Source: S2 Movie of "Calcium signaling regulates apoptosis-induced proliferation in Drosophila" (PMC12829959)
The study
The authors work on Drosophila eye-antennal imaginal discs, larval epithelia that form parts of the adult head. They use discs in which ey-Gal4 drives the cell-death gene hid together with p35, a baculoviral inhibitor of effector caspases, and ask what cytosolic calcium does in this tissue and what controls it.

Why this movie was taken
It is one of the comparison genotypes, ey>p35 (p35 without hid). A third-instar larval eye disc was dissected and filmed ex vivo in saline on a confocal microscope. The calcium sensor GCaMP6s is expressed under ey-Gal4 and is brighter when cytosolic calcium is higher. The display is in false colour; no colour key is given, but blue is presumably low signal and green to yellow or red higher. Single panel, one optical layer, one frame per second, 600 frames, 10 min in total. No clock or scale bar is printed.

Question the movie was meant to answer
In a disc expressing p35 alone, how does the GCaMP6s signal behave over 10 min, does it change, and if so where and for how long?

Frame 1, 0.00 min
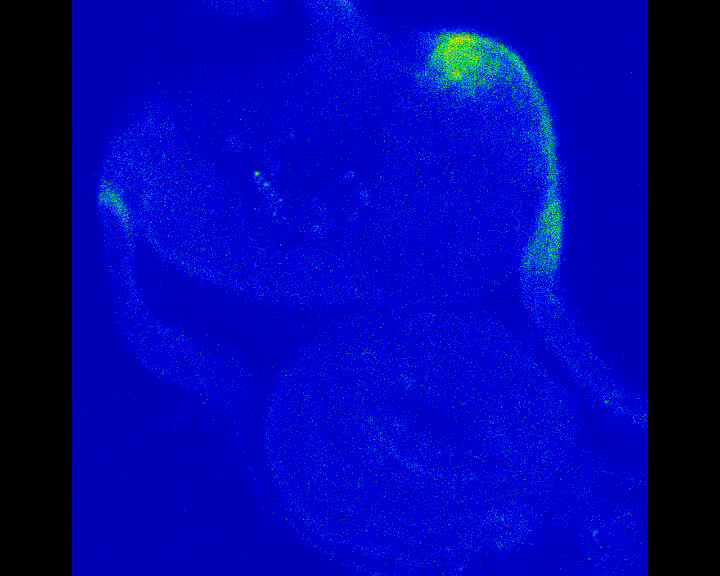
The tissue is an eye-antennal disc, a folded epithelial sac made of a columnar disc proper covered by a thin peripodial layer. The larger lobe is probably the eye disc and the rounder one, with faint curved folds, the antennal disc. In epithelia like this, cells keep cytosolic calcium low by pumping it into the ER and out of the cell. IP3 receptors can release ER calcium in brief pulses, and gap junctions can pass the signal between neighbours as a wave. Here p35 blocks the effector caspases Drice and Dcp-1, but no hid is driving cells toward death, so the movie tests whether p35 alone disturbs calcium.

At the start most of the disc is quiet, with GCaMP6s barely above background across both lobes. The exception is a continuous group of cells at one end of the eye lobe: the sensor is strongest there and stays raised along the adjoining margin to a thickened stretch of tissue. A smaller patch sits on the opposite margin. The graded, multicellular signal would fit a calcium wave caught in progress, but one frame cannot separate that from steady high calcium, stronger ey-Gal4 expression or tissue folded into the optical plane. Dissection damage at the edge could also raise calcium. The few interior specks might be single cells or debris.

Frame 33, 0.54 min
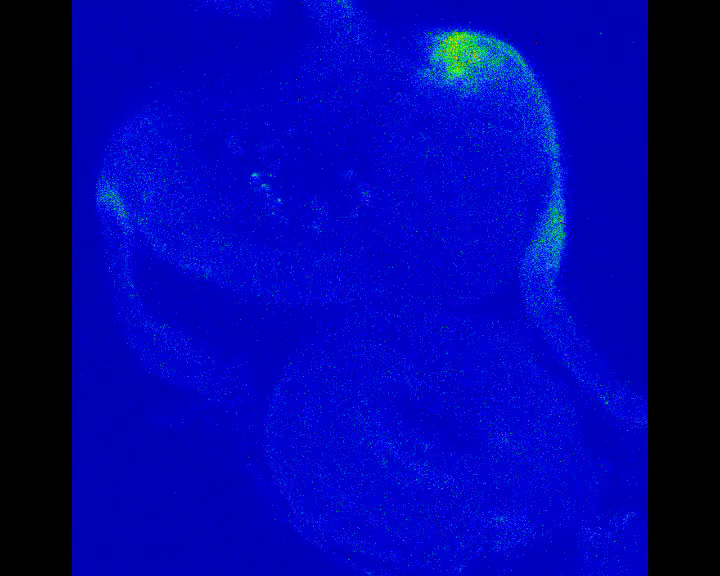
The disc's calcium pattern holds nearly steady for this half minute. The cells at the bright end of the eye lobe keep a high GCaMP6s signal, their boundary with quiet neighbours does not advance, and no new group of cells lights up in either lobe. This rules out a fast wave caught in progress, but not a slow one. Cultured wing discs show waves that cross the tissue at about 15 µm/s (PMC5317010), and also slow waves at about 0.4 µm/s in which each cell stays raised for nearly 6 min (PMC4980486). Sustained calcium entry or release, or simply more sensor in these cells, would also hold this steady, and the signal alone cannot separate them.

The group loses about a tenth of its signal and the quiet interior of the eye lobe loses a similar share, so bleaching or a common focal drift probably explains that fall. The adjoining margin dims rather more, with no front travelling along it. Calcium there may be slowly returning to rest, though the margin also shifts a little. So far, p35 alone is accompanied by no visible spreading calcium activity.

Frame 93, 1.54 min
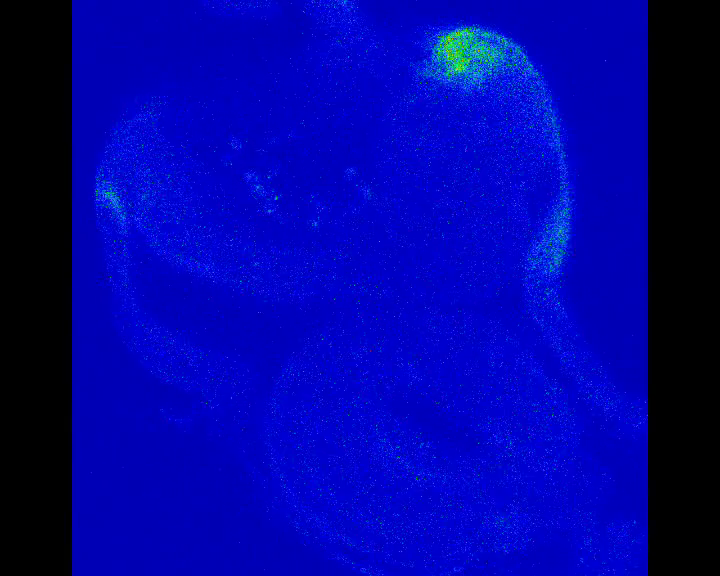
A few cells in the bright group fire a brief, weak calcium pulse. On the side of the group facing the adjoining margin, GCaMP6s rises by about 40% at 1.17 min, peaks at 1.25 min and has mostly fallen back by 1.35 min, while the tissue around it stays put. A rise lasting about 11 s fits a small calcium release or entry cleared by pumps; the movie does not show which. The pulse stays inside the group, and the quiet neighbours do not follow.

The rest of the group keeps a raised signal that falls slowly. By now a short burst cannot account for it, since local bursts in cultured wing discs last about 44 s, but cells in slow wing-disc waves stay raised for about 6 min (PMC4980486). Lasting high calcium, a slow wave or more sensor all remain possible.

The adjoining margin and its thickened stretch keep dimming gradually and together, with no front passing along them. This edge also moves slightly outward, a darker gap opens beside it and the interior specks soften, so a drift in focal plane is probably at least part of the cause. The antennal lobe stays near background.

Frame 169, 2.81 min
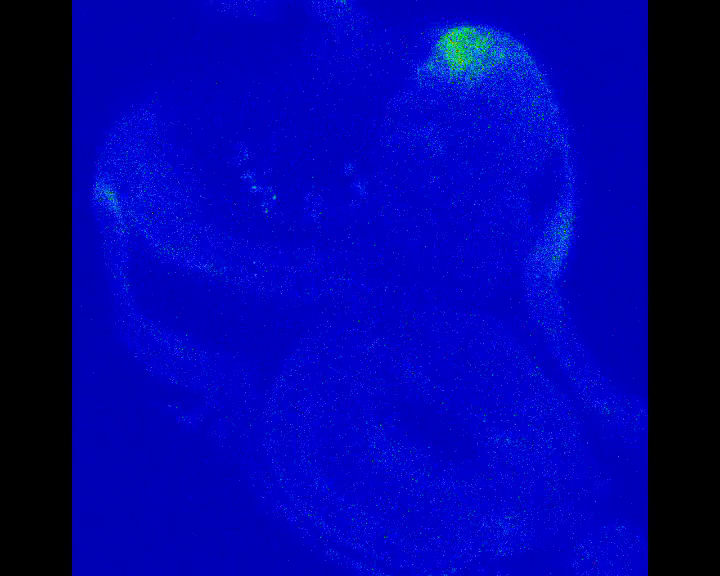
A patch of cells in the bright group fires a strong calcium pulse without launching a wave. On the side nearer the adjoining margin, GCaMP6s begins to rise at about 1.65 min, reaches roughly two and a half times its resting level near 1.88 min in the strongest cells, and is back down by about 2.2 min. The same cells gave a weaker pulse earlier. Several neighbouring spots rise within the same half minute and peak about 10 s apart, which fits cells that share a trigger or pass calcium or IP3 through gap junctions over a short distance. The tissue does not move during the rise, so this is not a focus change. The group's border with quiet cells stays put, and none of those cells joins. In cultured wing discs with weakened IP3 receptors, similar short bursts spread only one or two cells and never become waves (PMC4980486).

The rest of the group keeps a raised signal that continues to dim, and the quiet tissue dims in proportion, so bleaching or drift explains much of the fall. A very faint patch emerges inside the eye lobe from about 2.59 min; as the margin keeps shifting outward, this is more likely another fold or layer drifting into focus than cells starting to signal. The antennal lobe remains near background.

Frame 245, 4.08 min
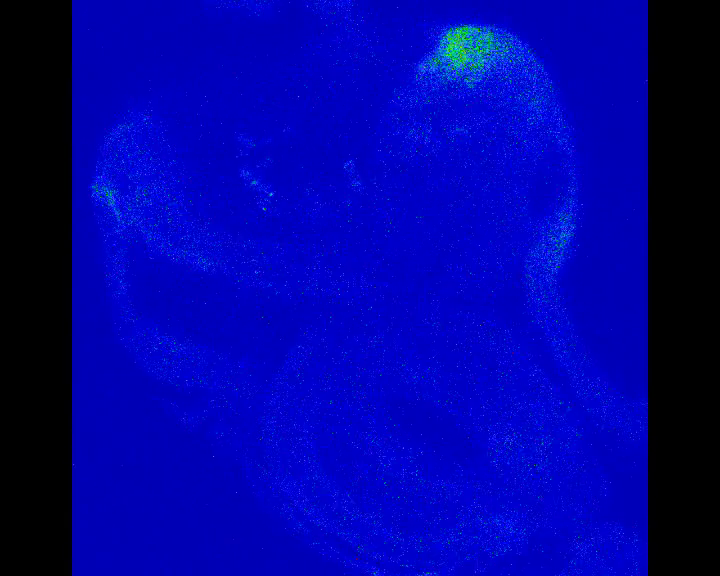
Two small sites in the eye disc fire distinct calcium pulses, one after the other. At the inner border of the bright group, a spot about the size of one or a few cells switches on at 2.83 min, reaches about three and a half times its resting signal, stays high for about 17 s and is back to the level of its neighbours by about 3.3 min. While it fades, a second spot at the group's corner away from the adjoining margin rises from about 3.0 min, peaks at 3.17 min, dips, peaks again at 3.53 min and is nearly back down by 4.0 min. The tissue barely moves, so these are bursts of calcium release or entry followed by clearance by pumps. IP3-receptor release is a likely source, but the movie does not identify it.

The cells between the two spots do not light up, so no spread is seen; the close timing may be chance or a trigger carried by cells that do not themselves fire. The double peak suggests that the corner cells can release again within about 20 s. The faint inner patch briefly resolves into a streak, then fades, which still fits focal drift. With p35 alone, calcium is therefore not static, but the activity is local and brief.

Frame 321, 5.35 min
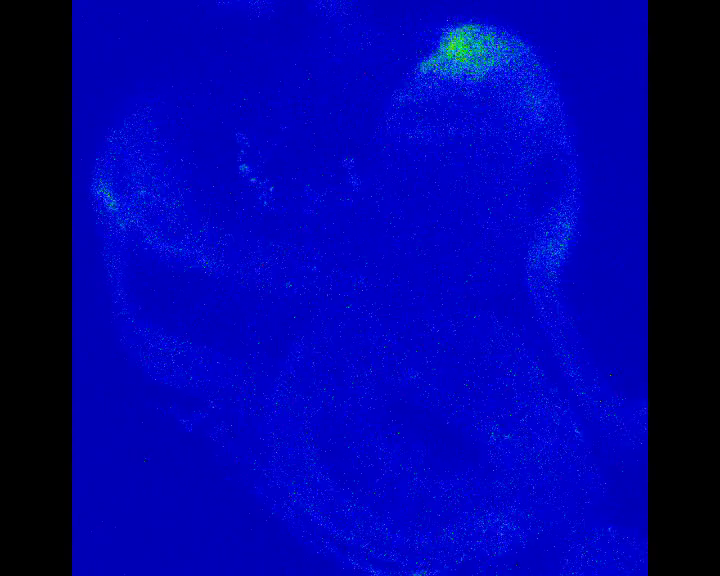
The eye disc grows quieter but does not fall silent. On the far side of the eye lobe, along the opposite edge, a small spot flashes at about 4.18 min for roughly 10 s; it is faint, and the cells beside it change little. In the bright group, the cells facing the adjoining margin give another weak pulse at about 4.82 min, again about 11 s long. These cells have fired before, so they can reload and release repeatedly. Neither event spreads, and the group's border against quiet neighbours stays almost fixed.

The group itself stays bright with no front in either lobe. After more than 5 min, a short burst cannot explain its level, whereas a lasting calcium load or more sensor still fits.

Two places begin a slower change. The cells at the group's corner away from the adjoining margin regain a modestly higher signal and keep it, and a faint, diffuse glow strengthens just inside the adjoining margin, between the group and the thickened stretch. Calcium may be creeping up in both, but tissue sliding through the focal plane could do the same, especially as the faint inner patch fades further. The thickened stretch keeps dimming slightly, and the antennal lobe stays near background.

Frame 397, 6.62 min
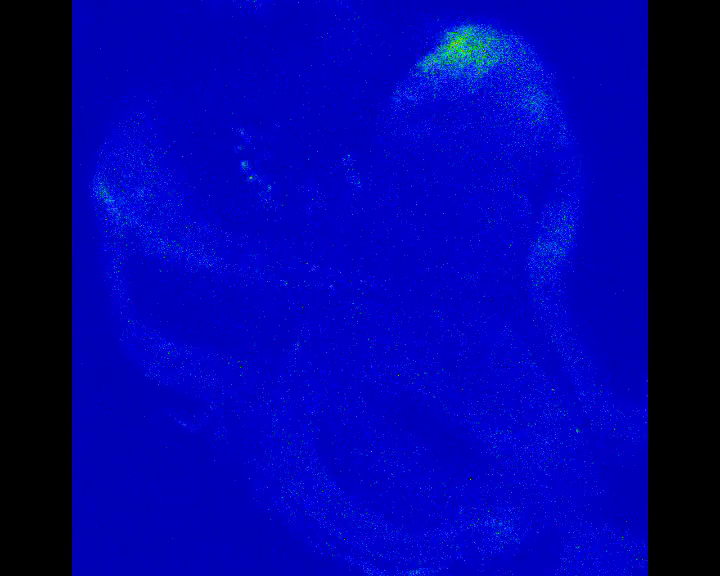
A few cells just inside the adjoining margin, between the bright group and the thickened stretch, slowly gain signal. Their GCaMP6s glow is diffuse at 5.35 min and becomes a small compact patch by 6.62 min, with about a third more signal above background and no clear dip on the way. A rise this slow and smooth is unlike the short pulses in the bright group. It fits calcium entry or leak slightly outpacing the pumps, or cells sliding into the focal plane. The edge has nearly stopped moving sideways, and the thickened stretch does not brighten with the patch, so refocusing of the whole margin is less likely, though a local tilt is not excluded.

The bright group adds two brief local events. Cells facing the margin pulse at about 5.73 min for 10 s, and cells toward the corner away from the margin brighten from about 5.85 to 6.17 min. Both are about 1.4-fold, and neither spreads. The corner itself keeps gaining signal along the flank, while the rest of the group dims only slightly. The faint inner patch disappears, and the antennal lobe stays near background, so calcium activity with p35 alone is still small and local.

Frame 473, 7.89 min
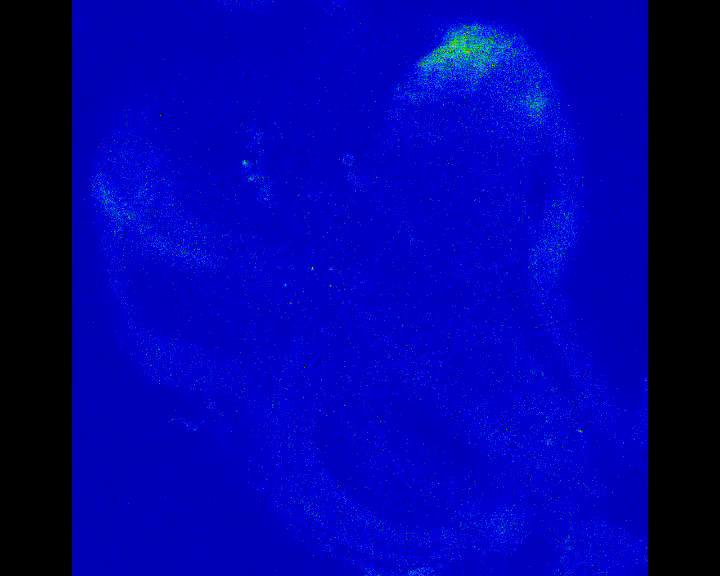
The few cells inside the adjoining margin keep gaining calcium signal, while cells in the bright group fire another distinct pulse. The margin patch brightens steadily from 6.62 to 7.89 min, by about 40% above background, and becomes more compact. It shows no fall between rises, so repeated ER releases refilled by SERCA would not be expected to look like this; a slow imbalance between calcium entry or leak and the pumps fits better. The thickened stretch nearby dims slightly over the same time, so general refocusing of this edge is unlikely, though a small local tilt remains possible.

The pulse is at the group's side facing the margin. Two neighbouring spots rise from about 7.22 min, peak at 7.30 and 7.35 min at up to twice their resting signal, and return by about 7.5 min. The peak reaches the spot nearer the margin about 3 s later, which could be short-range spread through gap junctions or two cells answering one trigger. It goes no further, and it does not reach the margin patch. The corner away from the margin keeps gaining signal slowly, and the antennal lobe stays near background. With p35 alone, calcium activity remains local.

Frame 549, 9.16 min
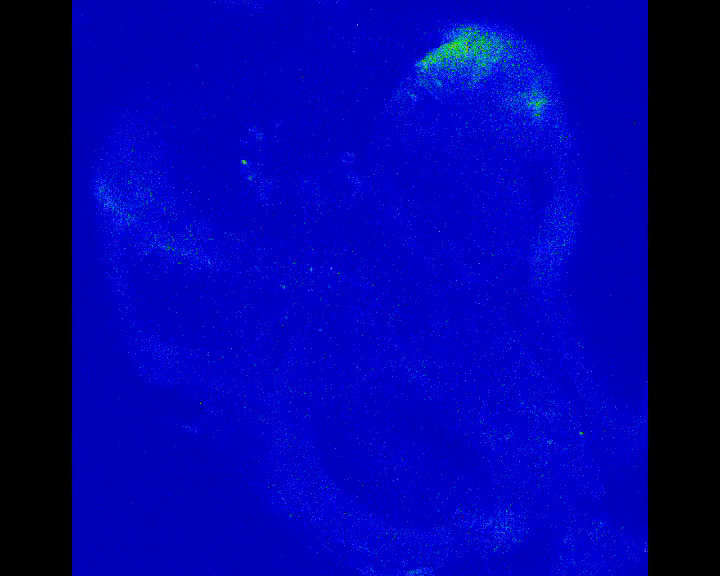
The bright group is at its most active in this interval, and the margin cells keep climbing. Three groups of cells fire brief pulses. Cells on the inner side of the bright group pulse at 8.02 min for about 10 s. Dimmer cells at its inner border rise from about 7.92 min, peak at 8.12 min and return by about 8.35 min. Cells on the side facing the margin then pulse at 8.45 min for about 10 s. Each roughly doubles its resting signal and returns to it, with no tissue movement. The first two sites lie close together and overlap in time, which may reflect a shared trigger or short-range coupling; no front follows, and the group's border stays put.

The margin patch does not pulse. Its GCaMP6s signal rises by roughly half above background between 7.89 and 9.16 min, faster than before, and becomes sharply peaked. A lasting imbalance, with entry or leak outpacing the pumps, fits this steady climb better than separate releases. The thickened stretch nearby dims slightly, which argues against refocusing of the whole edge, though not against a local tilt. A faint halo brightens around the patch, but no neighbouring cells clearly switch on. The antennal lobe remains near background and no wave forms.

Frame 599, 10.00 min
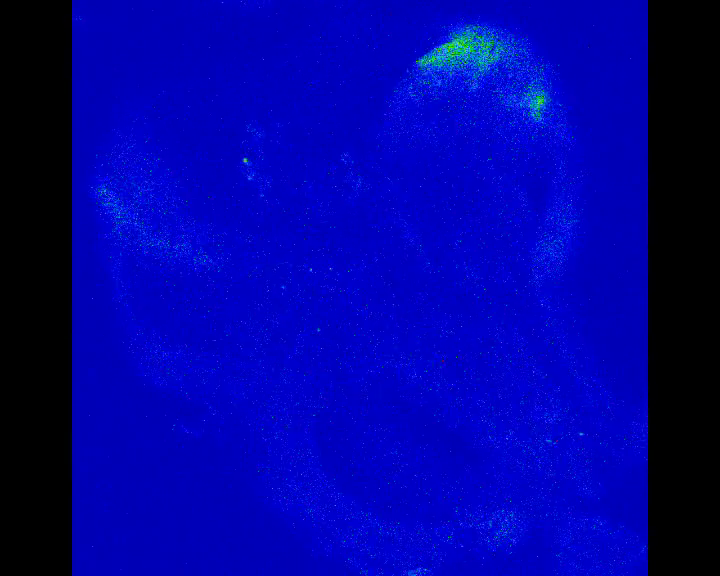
The disc ends the recording without a calcium wave, while the few cells inside the margin reach their highest signal. Their GCaMP6s rises by about a further quarter above background from 9.16 min, continuing a smooth climb that began around 4 min. More than five minutes of gradual rise supports a lasting imbalance, with calcium entry or leak ahead of the pumps, over separate ER releases. The thickened stretch does not brighten, but slow local tilting of the tissue remains possible. The bright group keeps its border and gives no clear pulse in this last interval.

Over 10 min, then, p35 alone is accompanied by one lasting bright region, a series of brief pulses (about 10–25 s each) that nearly all arise inside or at the edge of that region, and one slow local rise at the margin. None becomes a tissue-wide wave. The comparison disc with ey-Gal4 alone has a similar bright region at the same kind of place, and local pulses too, so p35 need not be the cause of either. In the disc with hid and p35, the signal is far stronger and pulses are several times more numerous and widespread.

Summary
Epithelial cells of the eye-antennal disc keep cytosolic calcium low by pumping it into the ER and out of the cell; ER release or entry raises it, and gap junctions can pass the rise to neighbours. Here p35 blocks effector caspases without hid driving death. Most of both lobes stays quiet for 10 min. A group of cells at one end of the eye lobe has raised GCaMP6s signal throughout; it lies beside what is probably the optic stalk, so this is probably the posterior margin. Its core loses nearly half its signal, mostly by 2.8 min, but the quiet tissue loses about 40% too, so bleaching or focal drift explains much of that. Cells inside or at the edge of this group fire brief pulses of about 10–25 s, clearest at 1.9, 3.0, 3.2–3.5, 7.35, 8.0–8.1 and 8.45 min; one faint flash occurs at the opposite edge of the lobe at 4.18 min. A few cells just inside the adjoining margin brighten smoothly from about 4 min to the end. Neighbouring spots sometimes pulse together, but no front crosses the tissue.

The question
In this disc, GCaMP6s signal is low and stable over most of the tissue, but it is not static. One region stays raised from 0.00 to 10.00 min, its cells pulse locally and repeatedly, each time for seconds to about half a minute, and one margin site rises slowly for more than five minutes. The ey-Gal4 comparison disc looks alike, with a similar bright region and local pulses, whereas the hid,p35 disc is far brighter and pulses more often and more widely. This suggests that p35 alone adds little. The limits are one disc per genotype, one optical layer and drift in focus. The lack of waves is also partly expected: wing discs in PBS showed no raised GCaMP activity, and waves needed fly extract in the medium (PMC5317010).

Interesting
First, the lasting signal at one end of the eye lobe could mean higher resting calcium, stronger ey-Gal4 expression, thicker tissue or dissection damage. Its presence in the ey-Gal4 disc makes p35 an unlikely cause, and the pulses show that calcium there is dynamic. A co-expressed calcium-insensitive red protein would give a ratio correcting for sensor amount and focus.

Second, the pulses stay within a few cells. In wing discs, lowering the IP3 receptor or Inx2 turns waves into such local bursts (PMC4980486), so weak release or weak coupling may confine them here. I am confident in the pulses, less in their source. IP3-receptor, RyR or innexin knockdown in ey>p35 discs would test it.

Third, the margin cells' slow climb could be calcium entry or leak outpacing the pumps, or slow injury from culture. I am moderately confident that it is a calcium rise, because the edge has stopped moving sideways and the thickened stretch does not brighten with it. Z-stacks would test for tilt; calcium-free saline or Orai/Stim knockdown would test entry.

